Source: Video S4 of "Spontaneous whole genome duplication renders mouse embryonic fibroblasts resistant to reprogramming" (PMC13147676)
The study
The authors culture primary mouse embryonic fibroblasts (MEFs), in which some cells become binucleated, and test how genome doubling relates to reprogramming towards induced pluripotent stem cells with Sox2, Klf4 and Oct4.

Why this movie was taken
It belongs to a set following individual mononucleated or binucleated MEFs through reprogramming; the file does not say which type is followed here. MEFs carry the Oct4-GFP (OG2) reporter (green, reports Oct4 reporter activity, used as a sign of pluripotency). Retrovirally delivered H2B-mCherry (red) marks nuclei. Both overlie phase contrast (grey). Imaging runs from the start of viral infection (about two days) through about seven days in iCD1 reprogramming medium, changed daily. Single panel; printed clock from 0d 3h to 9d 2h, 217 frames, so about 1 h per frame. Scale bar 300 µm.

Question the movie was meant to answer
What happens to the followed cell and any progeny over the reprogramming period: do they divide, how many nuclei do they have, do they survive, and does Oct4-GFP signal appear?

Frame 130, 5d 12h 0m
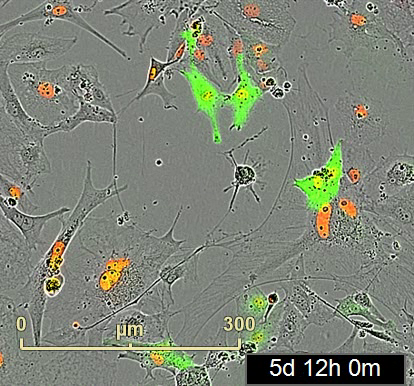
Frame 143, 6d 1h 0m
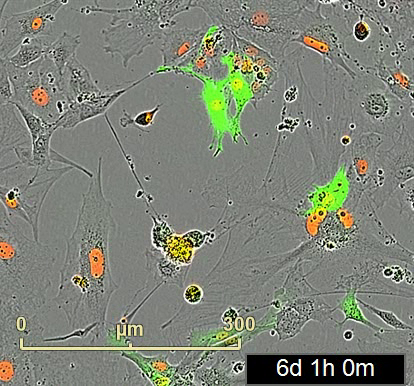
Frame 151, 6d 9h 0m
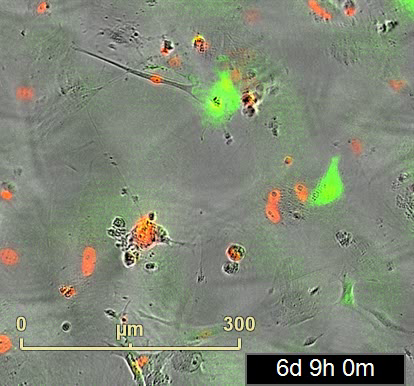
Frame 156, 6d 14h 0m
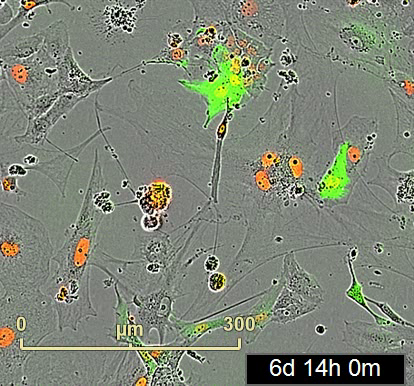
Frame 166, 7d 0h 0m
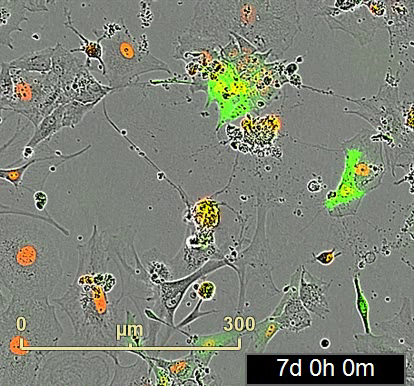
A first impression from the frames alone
Reporter activity appears in a previously negative cluster as a gradient from the early-positive pair. Seen: the cluster stays negative beside the bright pair for days. A reporter-positive patch or process lies among its cells by 5d 12h, then signal rises gradually, strongest next to the pair, until it is nearly even by about 8d. Inference: the early-positive cells may promote activation through contact, secreted factors or matrix. Alternatives are GFP transfer by fusion or bridges, overlap of spread positive cells, invasion by pair progeny, or a late cell-autonomous switch in relatives. One colony cannot separate these, but the spatial order is testable.

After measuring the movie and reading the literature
Late reporter switch-on beside an early-positive sister pair
In one colony of reprogramming mouse cells, a cluster beside two early-glowing sister cells gradually switched on the same pluripotency reporter about three days later, but this single colony cannot show whether the sisters influenced it.

No test of cause could be run: the movie has no removal of the early pair, no membrane label, and a lineage that is lost in the crowd. What follows is one colony.

The observation is partly right. A faintly green cell divides at frames 97-98 into two sisters that stay bright for days beside about six dim, red-nucleated cells. The green seen among the cluster at 5d 12h is an extension of the pair, continuous with its cell bodies. One cluster cell has a faint halo already at about frame 122. From about frame 164 the rest brightens in its own cytoplasm, and by about frame 190 the whole colony is green on this saturated display. After unmixing, the signal at 20-28 px is 20 at frame 171, against 0 over empty dish on the other side, so it is not glow.

Does it spread from the pair? Signal falls with distance in 14 of 14 frames, and the outermost zone reaches half-rise 4 h after the nearest, with slower growth; these fit spread. Depth from the rim predicts brightness better in 14 of 14 frames, which fits compaction and thickness, but my depth measure includes the pair and cannot separate the two, and a negative distance term remains in 9 of 14. A far patch is at times as bright as cells nearer the pair.

Other cells give mixed hints. The one neighbour of the first pair that I tracked stayed negative in 6 of 6 valid printed readings over frames 90-122. In MOESM13, however, a large cell next to a positive group turns green later, and in MOESM14 the green area grows outward while some edge cells stay negative.

The founder is seen to give five cells by frame 32. That the pairs and cluster all descend from it is inferred. I favour different delays within one clone (0.60); promotion by the pair (0.17) and colonisation by its progeny (0.16) both remain open.

Fig. 2B prints this colony as the mononucleated control, with bright and dim parts visible; the text read does not discuss them. Its arrows pass from pair to colony, whereas the movie suggests much of the colony came from neighbours. If these share the founder, the paper's claim stands. Variable latency within clones is known (PMC4053948), so this is a descriptive case of a known kind.

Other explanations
1) Contact, secreted or matrix promotion by the early pair: about 0.17. For: the evidence listed as against the favoured reading. Against: 1 of 1 tracked neighbour of the first pair stayed negative for about 32 h; far patch in the cluster; separate first activations. Contact was not sufficient in that one cell; promotion is not excluded.
2) Pair progeny form part or much of the colony: about 0.16. For: bright yellow nuclei at the base increase to three or four by frames 158-176, hourly frames lose individual nuclei, and Fig. 2B arrows run from pair to colony. Against: the bright patch stays distinct at lower left to about frame 196 and shrinks, while the dim cluster brightens in place.
3) GFP transfer by fusion or bridges: about 0.03. No fusion seen, but no membrane label.
4) Glow, bleed-through or overlap alone: about 0.04 for the late rise (dark away-side control); overlap is the likely cause of the green at 5d 12h.

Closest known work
Nearest paper opened: PMC4053948 (Lucky iPSCs, passages read), a review stating that monoclonal populations can give daughter iPSCs at unpredicted latency, while early-committing founders give clonal reprogramming of their whole progeny. Same: unequal delay in clones. Differs: mainly other cells and longer times. Left as new: one imaged MEF colony with an early bright pair and a later-activating adjoining cluster, a descriptive case only. PMC13147676 (source, passages read) prints the colony without discussing this. PMC2789972 (id tried from memory) could not be opened. Searches 34-37 listed no paper, by title and opening, on an Oct4 reporter spreading between neighbours in MEF reprogramming; PMC3466310 was not opened and by its abstract concerns a changed microenvironment for limbal cells. Search cover was limited.

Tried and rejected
Optical glow (away-side control dark). mCherry bleed-through as sole cause (unmixing calibrated on GFP-free nuclei; residual 95th percentile 14-23 means weak nuclear signal is unreliable). Depth regression kept only as suggestive because depth includes the pair. Log-slope doubling times, 8.1/6.4/10.6/13.8 h from near to far, are slower in the far bins, which goes against perfectly uniform activation, but mix growth, thickness and mask change. Neighbour tracking after about frame 122 rejected because it jumped between nuclei; frames 98, 106 and 110 gave no reading. Distance bins after about frame 180 rejected because the mask includes the cluster.

